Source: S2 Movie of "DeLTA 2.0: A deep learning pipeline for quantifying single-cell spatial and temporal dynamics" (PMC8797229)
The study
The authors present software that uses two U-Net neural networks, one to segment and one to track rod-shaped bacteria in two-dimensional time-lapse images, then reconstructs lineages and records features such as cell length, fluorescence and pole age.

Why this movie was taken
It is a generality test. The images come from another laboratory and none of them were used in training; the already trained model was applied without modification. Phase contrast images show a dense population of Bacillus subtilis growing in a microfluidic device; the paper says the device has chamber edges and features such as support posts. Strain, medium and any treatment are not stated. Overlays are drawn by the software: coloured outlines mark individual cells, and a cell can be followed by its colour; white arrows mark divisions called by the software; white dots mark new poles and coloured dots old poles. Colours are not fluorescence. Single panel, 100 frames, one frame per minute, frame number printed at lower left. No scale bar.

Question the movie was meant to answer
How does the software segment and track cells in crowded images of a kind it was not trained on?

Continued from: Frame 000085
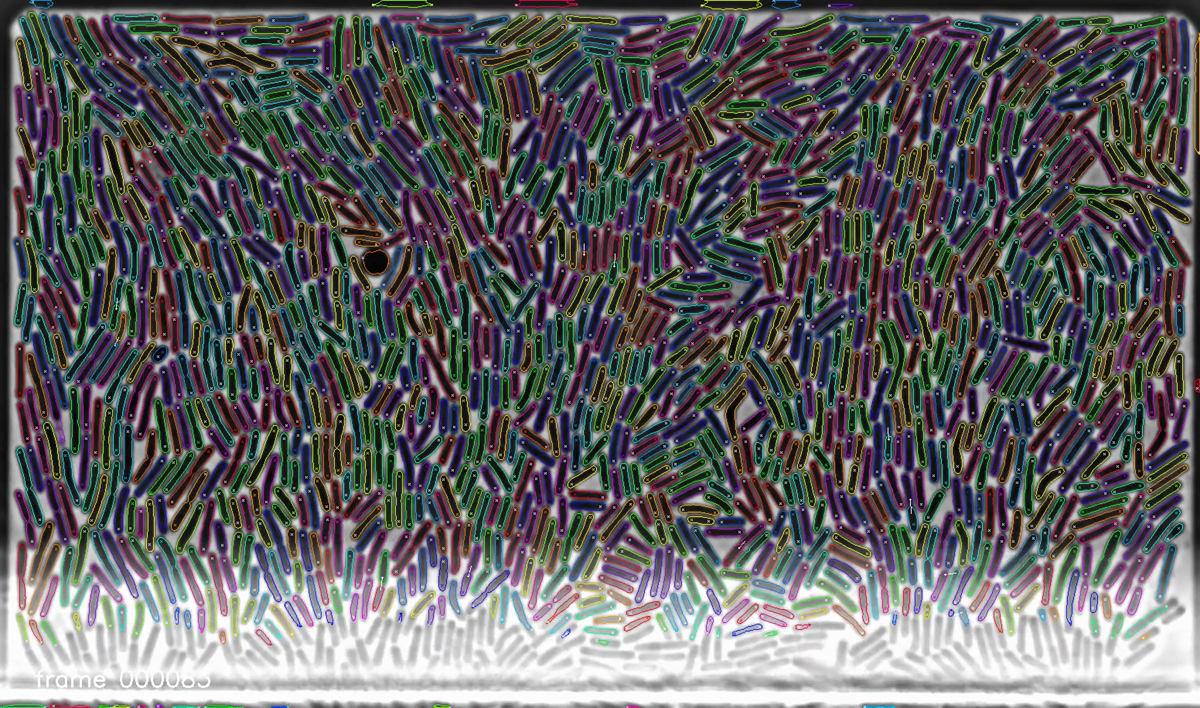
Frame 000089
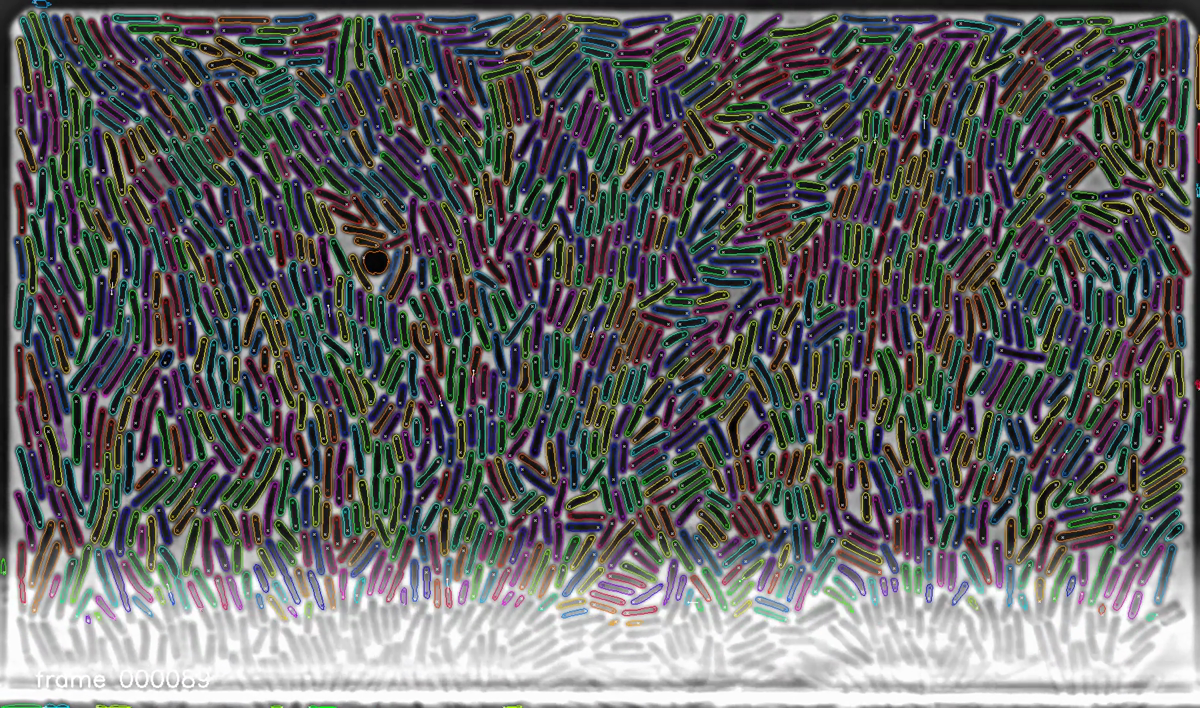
The sheet keeps its edge mostly packed this time, while cells behind continue to press toward it. On the side away from the post, outward-pointing rods draw together into an almost parallel block by clock frame 87; by 89 they fan slightly but stay crowded. Supply from growth is probably keeping pace with loss, so no large bay opens.

A few rows inward on that side, an oblique rod becomes strongly hooked by 89 where outward-pointing cells meet a crosswise stack. Its neighbours probably press it against that stack and bend it. A hinge at an unfinished septum is the alternative, and a division call nearby at 86 keeps that open. A crosswise rod deeper in creeps outward with little rotation, and the triangular void toward the middle persists. Divisions remain scattered.

Outlines withdraw along much of the edge although pale rods remain there, undoing the farther reach seen at 83, so many edge lineages again end without any cell loss.

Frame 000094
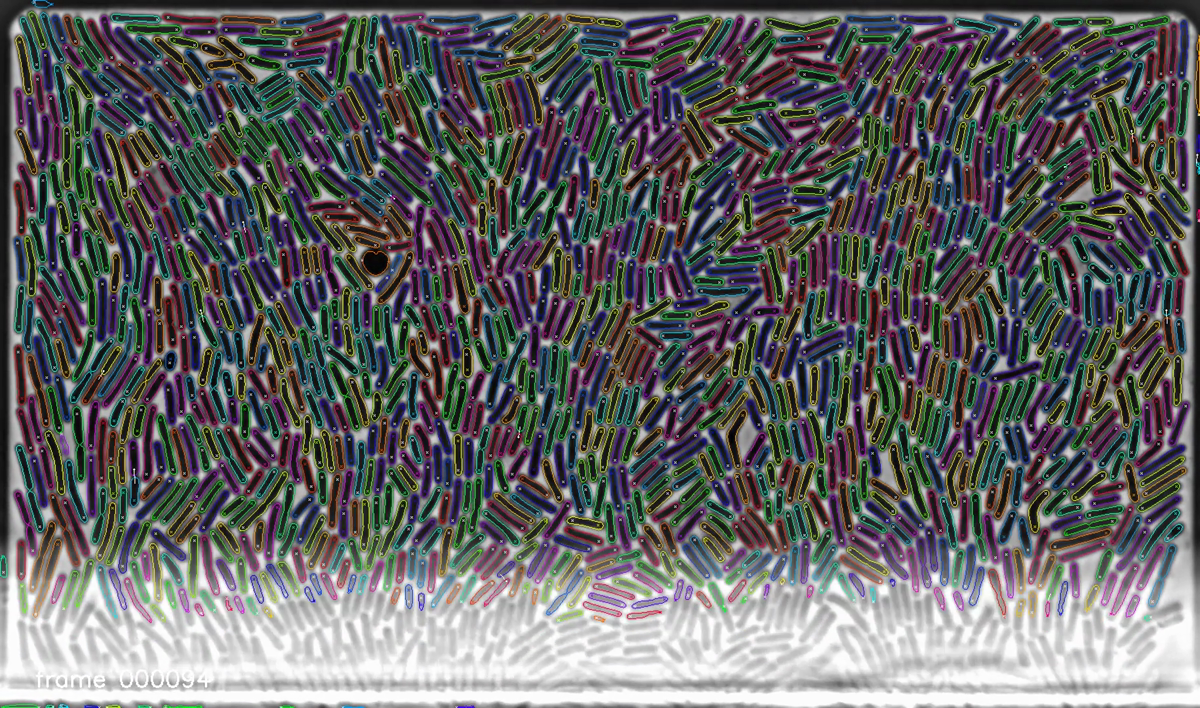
The sheet keeps feeding its crowded edge, but an abrupt local rearrangement opens a new void several rows inward on the side away from the post. Upright rods there still fill the space at clock frame 92; by 93, rods just outward of it lie obliquely and a grey gap appears behind them, still open at 94. They probably buckled or slipped sideways under the push from behind, and their new contacts now brace the gap. Two divisions are called beside them at 93, so fresh septa may have served as hinges, though such calls could also be errors made during rapid movement.

Farther toward the side wall, the crosswise rod noted earlier now swings gradually from one tilt, through crosswise, to the opposite tilt, probably because its two ends advance unequally. The triangular void persists, drifting slightly outward. The hooked rod stays outlined as one cell, modestly favouring bending over completed division. By 94, outlines retreat behind a newly dense stretch of edge, although its rods remain.

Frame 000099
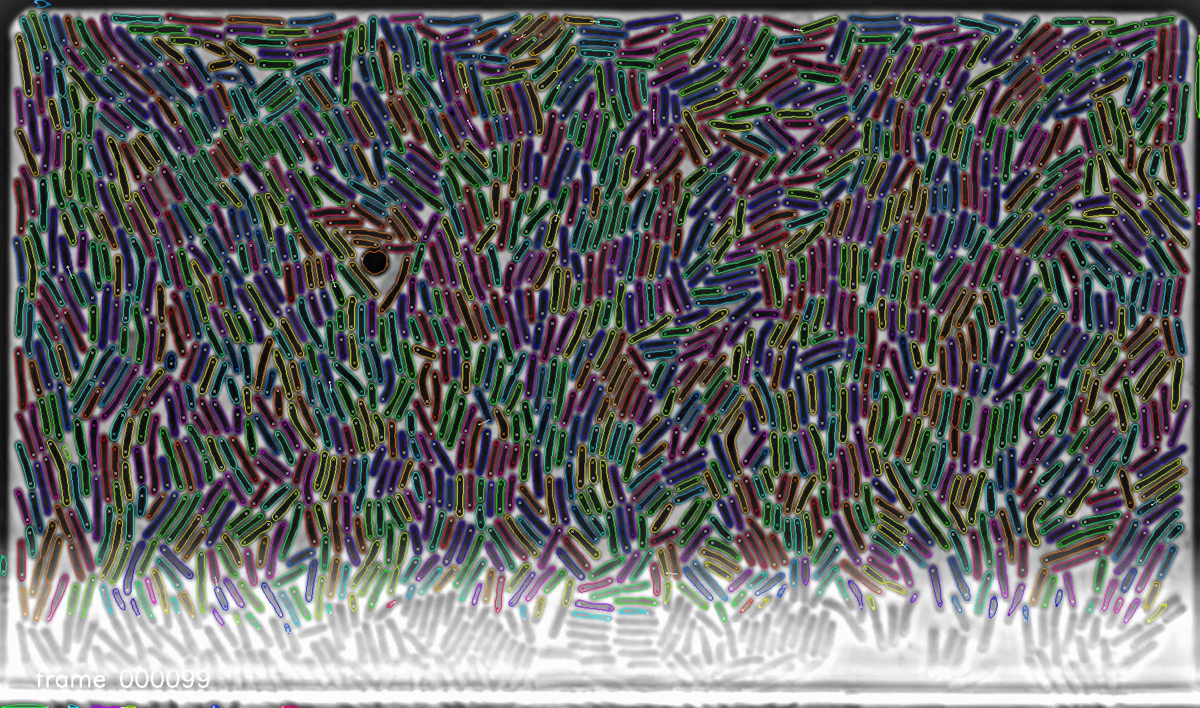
The sheet ends the movie still growing, shedding cells and refilling, though the flow that supplies its edge has kept its pace. Edge bays open by clock frame 95 both on the post's side and away from it. Away from the post the edge is sparse by 96, and by 99 bright bays separate its rods. Edge cells probably escaped faster than growth replaced them. Meanwhile, the crosswise stack mid-outlet stays parallel, and scattered divisions continue in a slowly moving interior.

Beside the post, a slender cell probably dies. At 94 to 96 it is paler than its neighbours and outlined as two short bodies; at 97 it has faded sharply under a single outline, and by 98 it is gone, leaving a grey smudge bounded by a curved rod. It vanishes in place within two minutes while its neighbours hardly move, which fits lysis better than slipping away, though leaving the focal plane is not excluded. The software had split it and now rejoins it, so its lineage and pole ages are unreliable.

Outlines withdraw along both halves of the edge at 96 to 98, even though bays are open, then extend again at 99. Crowding cannot explain that; lost edge contrast can. Interior tracking thus looks far more dependable than edge lineages.

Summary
The *B. subtilis* population behaves as a confined, growing, probably single-layered sheet. Rods elongate and divide without visible synchrony, and many daughters stay end to end in locally aligned patches. A full chamber leaves growth only one way out. Outward speed rises almost linearly from the closed wall and levels off near the outlet, as expected if each row carries the elongation of all those behind it. The stretch stays near 0.7% per minute throughout, which implies a doubling time of roughly 100 minutes if packing is constant. Every ninth step (8–9, 17–18, and so on) moves almost the whole sheet about twice as far, so a time point is probably missing there, and the clock understates elapsed time.

Supply is steady, but the edge is not. A group of edge rods surges at 10–11. A bay opens at 18, is no smaller at 20 and has filled by 25–26. At 38 a void opens behind the edge and is nearly filled by 41, while an edge bay stays open. The front leans at 51–54, collapses at 56 and is crowded again by 58–59; further loosening follows at 71–72, at 80, and on both sides from 95. Bracing between rods probably sets when cells are released; medium flow may help remove them. The interior stays slow but reorganises, and a cell beside the post fades and vanishes at 97–98.

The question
The movie answers the question partly. Without retraining, the model outlines most interior rods individually, including dense, misaligned and bent ones, from 0 to 99, and it calls plausible scattered divisions. It fails at the bright edge, where visible rods lack outlines (0, 50, 75, 99). Detection there falls or recovers in both halves of the edge within a minute (lost at 5, 13, 46, 78 and 96; regained at 56 and 80), together with the crispness of edge rods. Contrast or focus is therefore probably the main limit; packing adds local losses, as in a compact bundle at 48–49 and 52–54. The model outlines the post as a cell throughout, and chamber walls too. At 64 it links daughters separated by several rods, and it repeatedly splits and rejoins one pale cell beside the post (75–97). Interior lineages look credible and edge lineages do not, but without manual ground truth, error rates and pole-age accuracy remain unknown.

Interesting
1. Edge shedding is intermittent although the growth-driven flow behind it is steady, and different parts of the edge loosen at different times. This could mean that rods jam until bracing fails. The pattern is clear; its cause is only moderately certain. Faster, evenly timed imaging at varied medium flow and growth rate, with simulations of growing rods, could separate growth pressure from washout.

2. Two V-shaped cells divide at the bend (26–29 and 71–72). The first was already smoothly curved at 0, long before a constriction showed. Either crowding bent a whole cell, or a septum was already present and acted as a hinge. Division at the bend is well supported, its order relative to bending is not; a membrane dye with FtsZ-GFP would show whether a septum precedes bending.

3. A slender, paler cell pressed against the post fades in place at 97 and is gone by 98, leaving a grey smudge. Lysis is the likeliest reading, with moderate confidence; movement out of focus remains possible. Propidium iodide and focal stacks would test cell fate, and chambers without posts would show whether the post contributes.

